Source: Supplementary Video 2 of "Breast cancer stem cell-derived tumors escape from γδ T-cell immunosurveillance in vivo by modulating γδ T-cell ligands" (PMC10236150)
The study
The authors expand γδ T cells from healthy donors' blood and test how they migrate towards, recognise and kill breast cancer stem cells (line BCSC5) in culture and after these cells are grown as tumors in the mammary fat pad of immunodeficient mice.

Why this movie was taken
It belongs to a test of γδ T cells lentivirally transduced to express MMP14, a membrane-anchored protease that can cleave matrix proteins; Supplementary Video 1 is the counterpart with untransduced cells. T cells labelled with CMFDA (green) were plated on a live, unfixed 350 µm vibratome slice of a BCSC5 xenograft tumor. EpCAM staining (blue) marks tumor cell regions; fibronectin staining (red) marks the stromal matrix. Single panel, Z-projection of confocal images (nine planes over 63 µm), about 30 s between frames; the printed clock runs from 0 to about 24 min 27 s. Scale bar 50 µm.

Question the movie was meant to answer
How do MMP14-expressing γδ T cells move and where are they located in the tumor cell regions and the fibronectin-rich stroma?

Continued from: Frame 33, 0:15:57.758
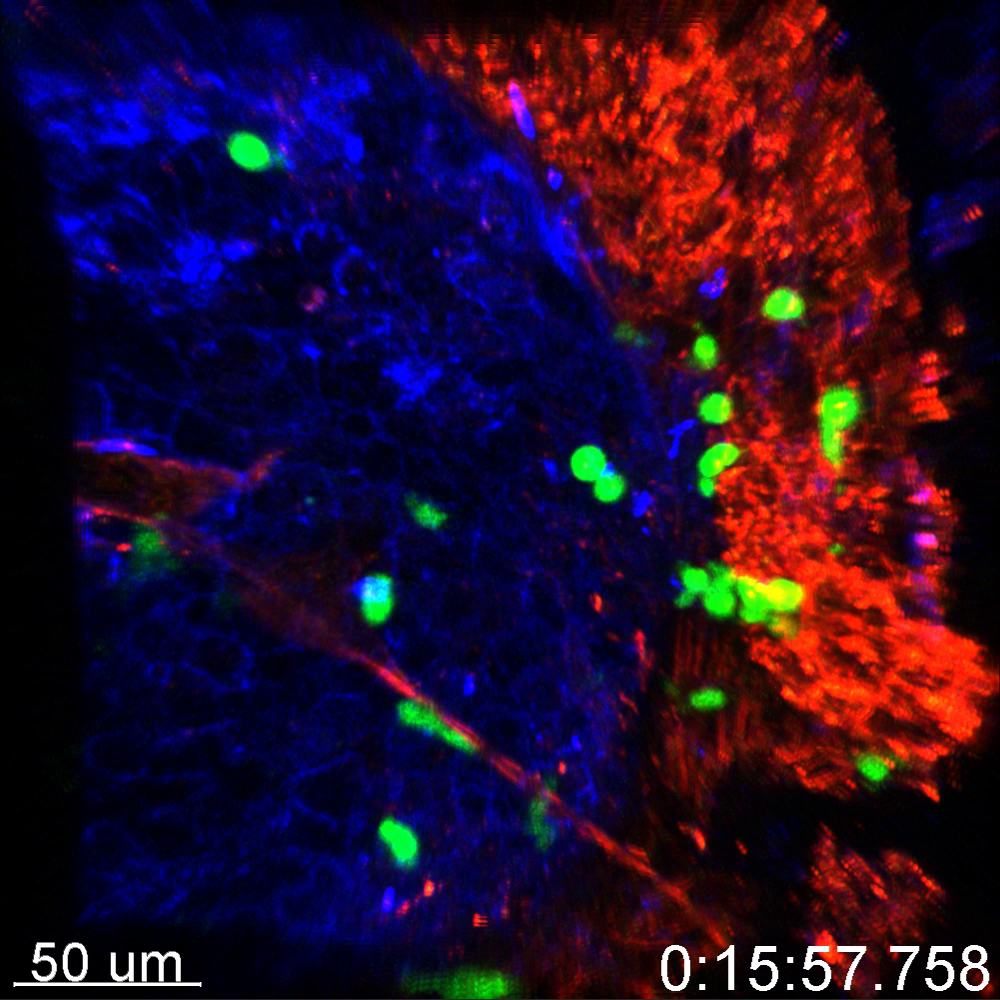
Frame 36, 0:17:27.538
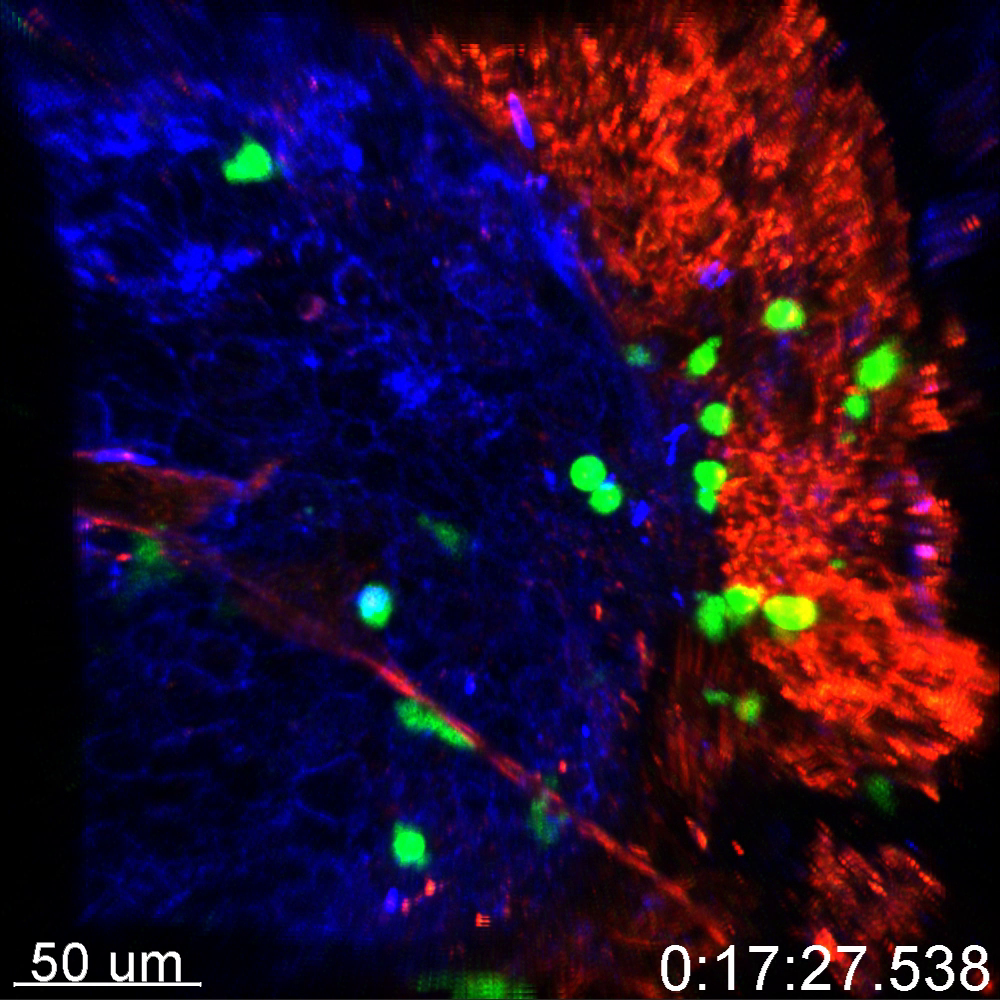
The γδ T cells now show a sharp split between committed crawling and probing on the spot. In the outer stroma, the broad-fronted cell advances about 18 µm beyond tissue drift in 90 s, roughly 12 µm/min. A smaller body follows and pinches apart from it, so it is probably a second cell or a nearly severed tail.

On the looser fibronectin, the cell that crossed from the nest shifts about 10 µm toward dense stroma, dims and ends as two small spots, probably the visible ends of one cell squeezing deeper.

At the border, the bent lobe withdraws from fibronectin and rounds as the lower lobe regrows, another reversed probe. The cluster tightens, while its matrix-side member rounds off and separates over fibronectin.

In the nest, one T cell rounds beneath an EpCAM-positive body without evident killing; another changes shape without travelling. The nest pair stays arrested, and no cleared track marks the fast crawler's route.

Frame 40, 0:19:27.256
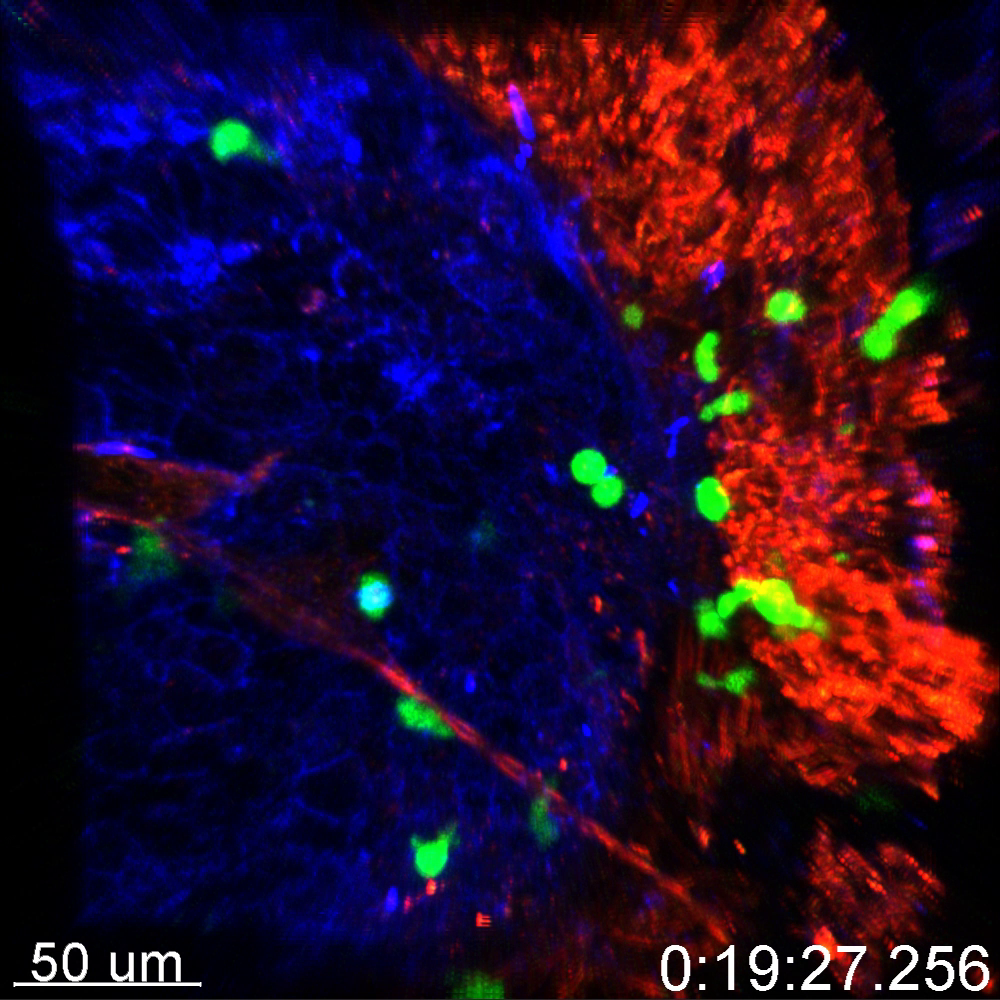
The γδ T cells keep translocating and reshaping in both compartments, and several pairs of bodies now look like single cells constricted at the waist. At the border, the two-lobed body closes within a minute into one oval of single-cell size, so my two-cell alternative is less likely. On the looser fibronectin, the two spots become one elongated body, then a body with a thin process, fitting one cell squeezing between strands. In the outer stroma, the follower keeps pace with the leader and joins it as a similar-sized lobe while both advance about 17 µm outward; "nearly severed tail" now seems wrong, leaving two cells in tandem or one hourglass-shaped cell.

Just above the border oval, a round cell stretches into a rod over fibronectin, while the matrix-side cluster member returns to its neighbours, trailing a process. In the nest, one T cell branches and advances about 8 µm; another fades while moving toward stroma, probably deepening. The nest pair stays arrested, and fibronectin shows no cleared track.

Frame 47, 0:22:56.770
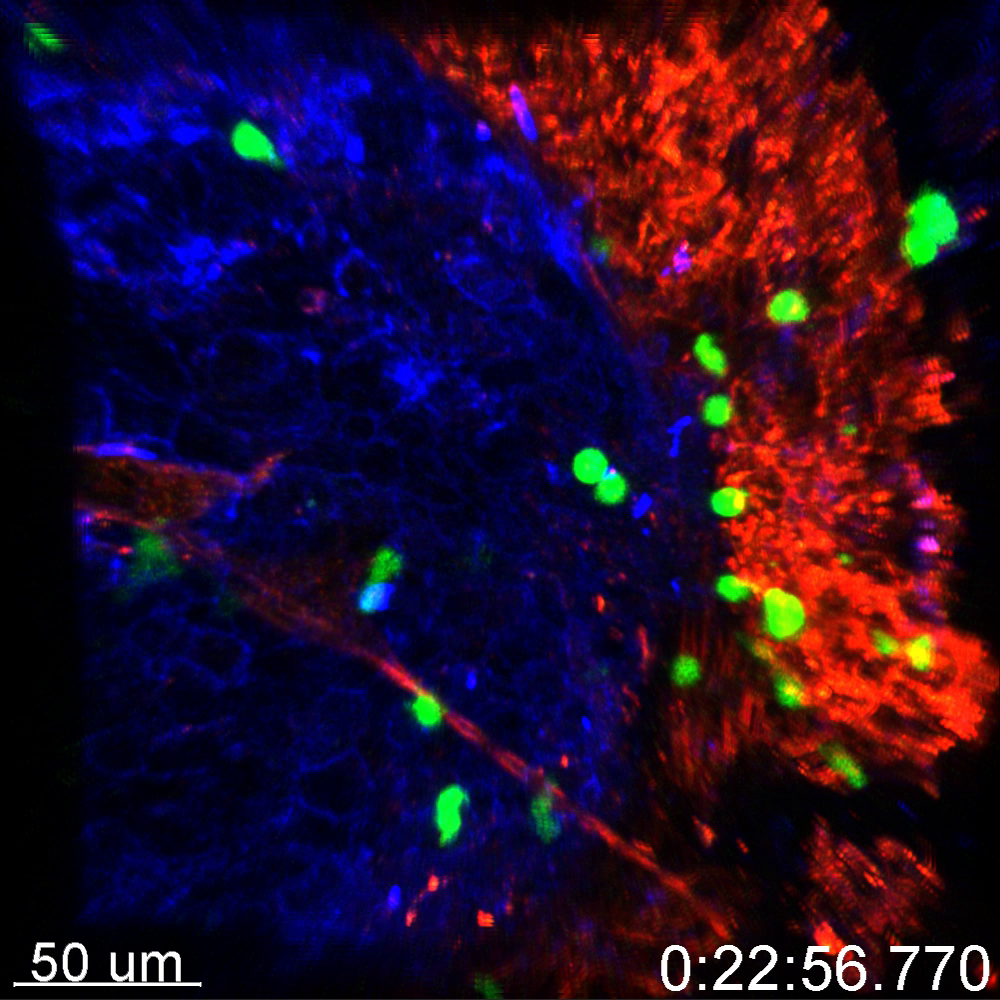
The γδ T cells now give their clearest view of traffic within dense matrix. As the border cluster breaks up, one cell apparently crawls outward over fibronectin, covering nearly 30 µm at about 8 µm/min. It keeps a compact front with a dimmer portion behind, and no durable channel marks its route, so it probably squeezes through existing gaps or moves over the surface; local MMP14 cleavage remains possible. Another member stretches out and slides about 25 µm along the edge between loose and dense fibronectin.

Matrix entry is also reversed. The cell that had crossed onto the looser fibronectin stretches out, dims, then draws back about 15 µm toward the nest and rounds up. Along the upper border a dim cell that had long sat still crawls about 20 µm, following the nest–stroma interface.

The outer pair moves nearly 30 µm to the stromal margin, nearly parting before rejoining, which favours two cells in tandem over my hourglass alternative. At the nest border, the rod rounds up while the oval below shifts further onto fibronectin.

In the nest, a T cell slides off the EpCAM-bright body it had overlapped, which persists, so prolonged contact ended without evident killing. Below the septum another crawls about 12 µm, while the nest pair stays arrested.

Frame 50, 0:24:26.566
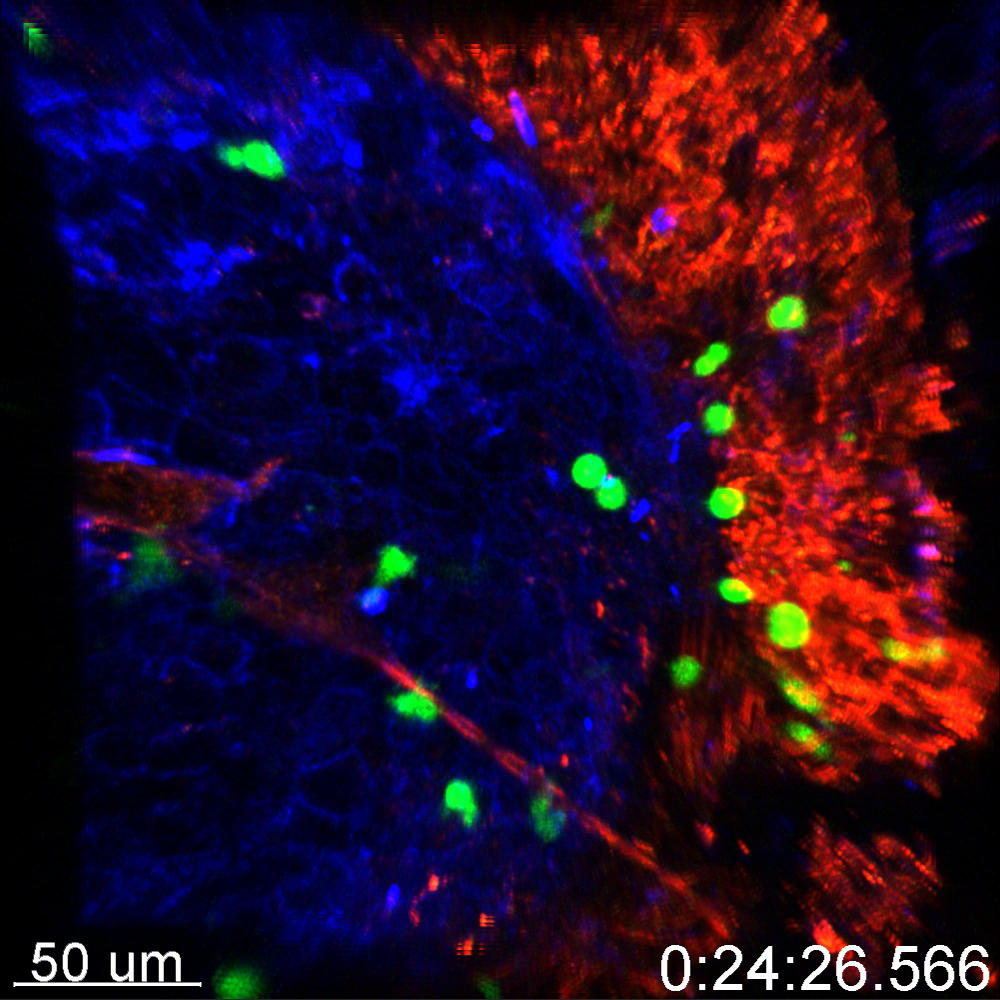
The γδ T cells end the movie still moving in both compartments, with no collective shift toward the nest. At the stromal margin the outer pair fades one body after the other, which supports two cells in tandem; they probably left the imaged depth. From the stroma's outer edge, another cell crawls about 13 µm inward at 8–9 µm/min and draws up to the elongated cell lying along the dense fibronectin. The recent outward crawler stops, dims and stretches within the dense matrix, perhaps squeezing deeper. At the nest border the former rod stays round and still, while the cell just above it rounds up, then constricts into two lobes at a new angle, repolarising without travelling. The dim cell on the upper border keeps following the interface.

In the nest, one T cell fully separates from its EpCAM-bright body, which remains intact, and the septum cell extends a few micrometres off the strand. The nest pair is still arrested.

These MMP14-transduced cells thus crawl in both tumor nest and stroma, but with no lasting matrix gaps, the protease's contribution can only be judged against untransduced cells.

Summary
Γδ T cells crawl over and through two linked compartments: EpCAM-marked tumor nest, and fibronectin-rich stroma that both borders it and sends a septum into it. At 0:00 T cells already occupy both. They move by stop-and-go, apparently amoeboid crawling: a cell rounds, polarises, elongates, pulls its rear forward, then often pauses. In the first 3:30 two cells moved 20 µm or more over dense fibronectin. By 8:28 one member of a three-cell nest group had crawled away at about 8 µm/min, and another nest cell had crossed the septum, narrowing to a neck at the strand, and moved on. Around 9:00–10:00 a compact stromal cell covered nearly 30 µm in a minute. To 13:58 cells probed the stroma–nest edge, some reversing, and the cell from the nest group reached a small border cluster. Between 15:57 and 17:27 one cell was out on looser fibronectin and another crawled through or over dense stroma at about 12 µm/min. By 22:56 the cluster had broken up, one cell moved outward over fibronectin, and the cell on looser fibronectin had drawn back toward the nest. At 24:26 cells still occupied both compartments. Several, including a nest pair, scarcely moved throughout. Fibronectin showed no lasting gaps, so the cells probably used existing paths or cleared matrix below this resolution.

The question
The movie answers this partly. MMP14-transduced γδ T cells are located in the EpCAM nest, along its fibronectin border and septum, and over the stroma, and active cells crawl in each place, mostly at 4–12 µm/min with a rare faster burst (0:00, 8:28, 10:28, 17:27, 24:26). In human lung and ovarian tumor slices, resident CD8 T cells averaged about 3–7 µm/min (PMC4600956). Traced crossings led mainly from nest to border; one cell withdrew from loose fibronectin toward the nest, but none was followed from deep stroma into the nest. A rough count falls from about fourteen to ten in the nest and stays near ten in or beside stroma, though cells leave the field and depth. Projection blurs whether cells are in, above or below matrix. In the untransduced counterpart (Supplementary Video 1), cells tracked the same way typically moved about 1 µm in 3 minutes, against 2–3 µm here, and about 5% against 20% of 3-minute tracks exceeded 8 µm; the difference was clearest in stroma. That agrees with MMP14 aiding migration, but it compares one slice with another of different architecture and does not show cleavage.

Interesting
First, two nest T cells stay round and touching for 24 minutes with a small EpCAM-positive spot between them, moving under 2 µm after the first few minutes while others crawl nearby. They could be engaging tumor material, adhering to each other, or unfit. Arrest is certain, cause unknown; calcium and viability reporters with 3D imaging would separate these.

Second, a T cell near the septum gradually overlaps an EpCAM-bright body about 9 µm across, then comes off its opposite side, leaving it much the same size and brightness (0:00, 19:27, 24:26). A second T cell also left a smaller EpCAM-positive body in place when it crossed the septum (3:29, 6:59). Either could be a tumor cell that survived contact, but the small size also fits a fragment or dead cell. My confidence in contact is moderate because of the projection; a death dye and nuclear stain, followed for hours, would test it.

Third, a small EpCAM-positive body without CMFDA crosses the stroma at about 10 µm/min (0:00–4:00), and similar lobed bodies later change direction, one meeting a dim T cell at the border around 10:28 before moving away. Such motion argues for living cells rather than debris, probably mouse leukocytes that took up antibody or tumor material; tumor-associated neutrophils elsewhere averaged 8.8 µm/min early after tumor-cell injection (PMC6603174). Identity is uncertain; mouse CD45, Ly6G or F4/80 staining and an isotype control would help.

